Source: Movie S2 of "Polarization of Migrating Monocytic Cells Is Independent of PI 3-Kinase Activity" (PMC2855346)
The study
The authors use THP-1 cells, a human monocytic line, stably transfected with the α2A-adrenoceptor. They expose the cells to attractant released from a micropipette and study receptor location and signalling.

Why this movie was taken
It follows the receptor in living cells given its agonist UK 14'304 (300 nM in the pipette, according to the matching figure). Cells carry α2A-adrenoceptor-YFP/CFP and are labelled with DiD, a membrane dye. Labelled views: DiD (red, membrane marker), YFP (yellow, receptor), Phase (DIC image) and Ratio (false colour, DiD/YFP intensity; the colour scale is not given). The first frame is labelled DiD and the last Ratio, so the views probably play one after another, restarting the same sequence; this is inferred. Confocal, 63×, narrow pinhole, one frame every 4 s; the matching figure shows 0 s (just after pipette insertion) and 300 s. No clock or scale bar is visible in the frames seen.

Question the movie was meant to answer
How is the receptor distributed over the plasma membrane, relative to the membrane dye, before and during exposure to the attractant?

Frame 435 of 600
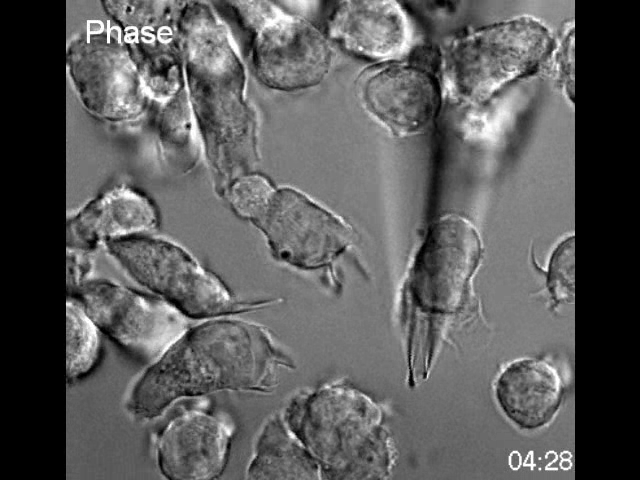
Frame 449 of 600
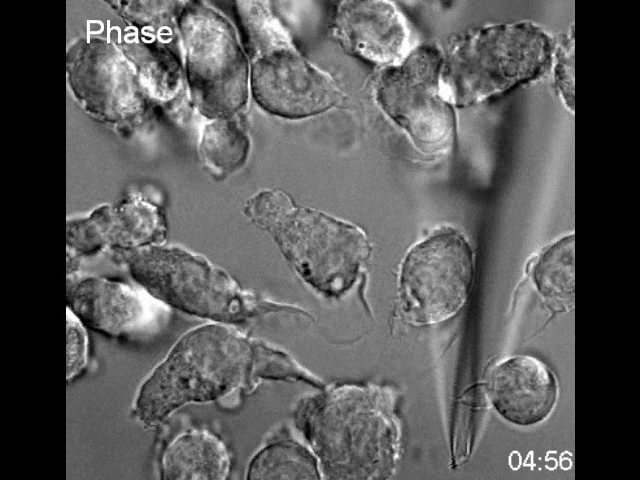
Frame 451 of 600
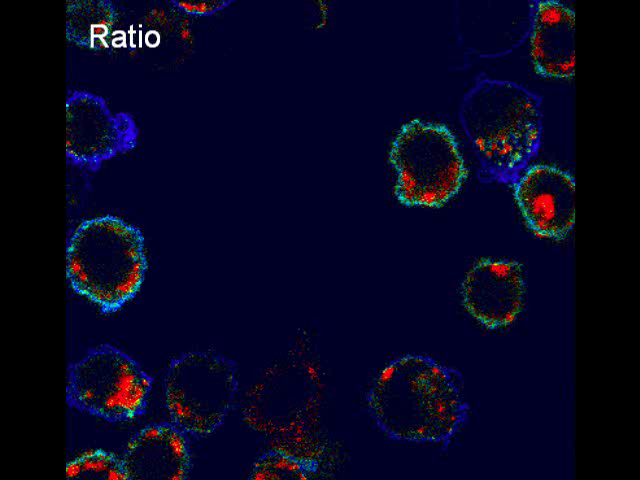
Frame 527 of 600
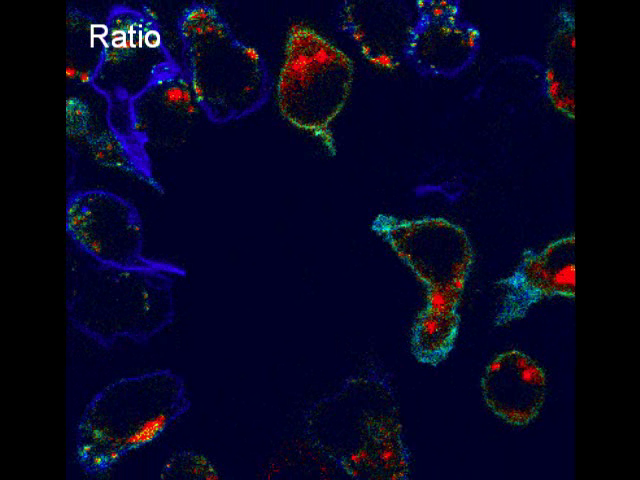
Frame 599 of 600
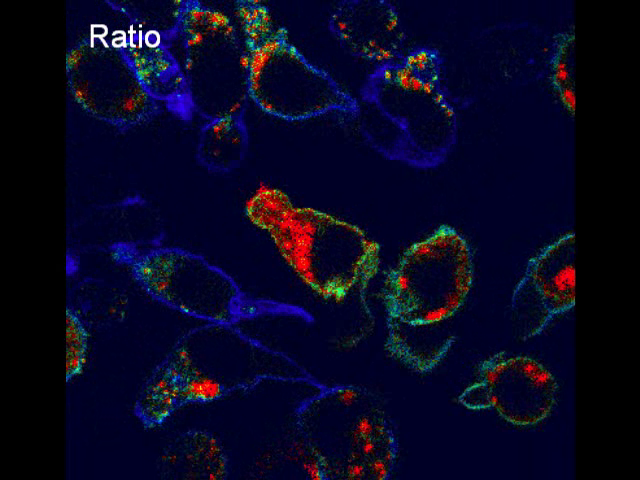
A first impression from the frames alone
Protrusions of either polarity read modestly receptor-rich relative to DiD. Seen: in cells away from the bottom of the ratio scale, the inner arm, the contracted lower lobe, the later lamella and neighbouring ruffles shift toward the receptor-rich end compared with the body rim. The change follows protrusion, not source direction, and the upper cell's broad sheet shows little of it. Inference: DiD may be depleted in actin-rich or newly added membrane, receptor-bearing membrane may be delivered there, or dye-loaded organelles under the body rim may raise its ratio by blur. The first option would mean the reference dye is not neutral.

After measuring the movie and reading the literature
Dye inside cells may fake receptor-rich protrusions
In one movie, protrusions of four of five measured cells look richer in receptor than the cell body, and reference dye lying just under the body's membrane is enough to account for this in most frames tested, though not in one newly formed sheet and not clearly in one cell's thin ruffles.

The deciding test, a second membrane marker or an inert membrane protein, is not available: the other movies opened carry no DiD. The cause below is therefore inferred.

The authors asked whether an attractant receptor shifts along the membrane of migrating monocytic cells, using DiD as reference. The first reader noticed that arms, sheets and ruffles look more receptor-rich than the body. That is seen: in the authors' ratio frames the median hue moves from 141 to 210 in the central cell, 144 to 173 in the small cell and 176 to 225 in the right-edge cell, but not in the upper cell's sheet. Recomputed from the DiD and YFP blocks, 46 of 48 protrusion regions lie below their 8-px rim, median 0.55; four of five cells agree and the upper cell is mixed. The contracted lobe is a poor example, with 10-23% of DiD pixels saturated.

DiD does not stop at the membrane. Moving inward, DiD/YFP rises from about 1.4 to 2.25 in the central cell and from 1.8 to 5.7 in the small cell, on all sides. Blur from this shell can inflate the rim. Fitting the internal dye separately moves the median to 1.10. Forcing the rim's membrane ratio to equal the protrusion's fits nearly as well in 18 of 20 cell-frames from four cells, or 17 of 20 with wider DiD blur. The central sheet also rises from 0.9-1.0 to 1.75 as the dye-laden body enters it.

Several measurements speak against a complete account. With the outer flank as reference, 35 of 48 regions remain below 1. The flank does not fall outward as simple blur predicts. Many fit ranges are wide, and the fit reads low in simulation. The young central sheet at t=62 fails the forced fit. The right-edge cell's thin ruffles carry as much receptor per length as its rim but about half the DiD, and black level does not explain it, although the forced fit just tolerates them. I put internal dye at about 60% and true dye depletion at 25%; receptor delivery is unlikely, because the receptor per line is not raised there.

The source paper notes dye in organelles, calls the ratio even and plots equal front and rear values. It does not compare protrusion with body, so its conclusion is not contradicted. The nearest other paper opened uses the related dye DiI as reference and changes samples once it internalizes. What is left is a caution about DiD ratios in cells that have taken up the dye, from one movie.

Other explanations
1. DiD truly depleted in thin or newly formed protrusions (about 25% as main cause). For: right-edge ruffle line integrals give DiD/YFP 0.45, 0.63, 0.70 at t=68, 72, 74 against rim flanks 1.20, 1.33, 1.29, with YFP equal to the rim (about 370/370, 521/520, 510/459) and DiD about half (167/444, 330/694, 356/591). Black-level clipping is unlikely there: intercepts -2 to -6 grey levels, 24-31 needed. The young central sheet at t=62 is also too low. Against: the constrained rim fit accepts the right-edge ruffle ratios too, at the edge of its range at t=68; lower protrusions of that same cell are mostly 1.0-1.3, one 0.79; small cell's arm equals its rim flank at t=9 though it is lower at t=11-12; upper cell's sheet is not low; ruffle ratio shows no recovery trend.
2. Receptor delivered to protrusions (about 5%). Against: YFP per line in the right-edge ruffles equals the rim. The small cell's arm has about 2.5 times the rim's YFP, but DiD also rises about 1.5-2.6 fold, as two apposed membranes would give. No inert membrane protein to test it.
3. Saturation, focus and display (about 8%). Saturation is real in the contracted lobe only; sheets entering the focal plane mix shell and interior. A hidden offset of only 4 grey levels would bring the young sheet to 1.2, though not to the 2.0 the fit asks for.
4. Misregistration or motion (about 2%): whole-frame shift within about 1 px, ruffle centroid offsets under 0.5 px where defined.

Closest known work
Nearest opened: PMC2855346 (source). Same data, organelle dye noted, even ratio claimed. Left as new: only the protrusion/body comparison and the inward DiD gradient that can account for most of it.
PMC11217499 (opened): DiI as membrane marker to normalise protein images; topography fakes clusters; new sample taken once DiI internalization became apparent. Same: related carbocyanine reference whose internalization limits use. Differs: single-molecule imaging, no migrating leukocytes or protrusions.
PMC2671458 (opened): flotillins cap in the neutrophil uropod; cites Seveau 2001 on membrane domain segregation. From memory only, Seveau reported a long-chain DiI analogue kept out of the lamellipodium; not openable, so an untested lead and possibly the precedent for true dye depletion.
PMC4739120 (opened): keyword search found no passage on a membrane reference.
PMC7443568 (not opened; abstract opening): DiI diffusion and membrane topography.

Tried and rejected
- Automatic body/protrusion split by opening: left sheets in the body and merged neighbours.
- 8-px rim from a box and rim traced on the YFP maximum: contaminated by a bright neighbour at t=18-35. A check gave protrusion/rim medians 1.07-1.10 over 24 central-cell ROIs, against the shift, but these include the contaminated frames and favour high-YFP pixels; not used for the verdict.
- Excluding rims within 10 px of bright dye clusters: did not remove the shift in clean frames.
- Black-level clipping for the right-edge ruffles: intercepts too small.
- Depletion then recovery in the right-edge ruffle: 0.73-0.99 at t=65-74, no trend.
- Forced-ratio rim fit as proof: 17-18 of 20 compatible but often weakly constrained; frames failing are central t=62 (both blurs) and t=48 (both; protrusion above range), lower-left t=10 (wider blur).
- Small-cell loop time course crashed on empty frames, not repeated.
- Upper cell: rim profiles failed at t=54, 62, 65 and its 6 usable ROIs were mixed; it was left out of a check.

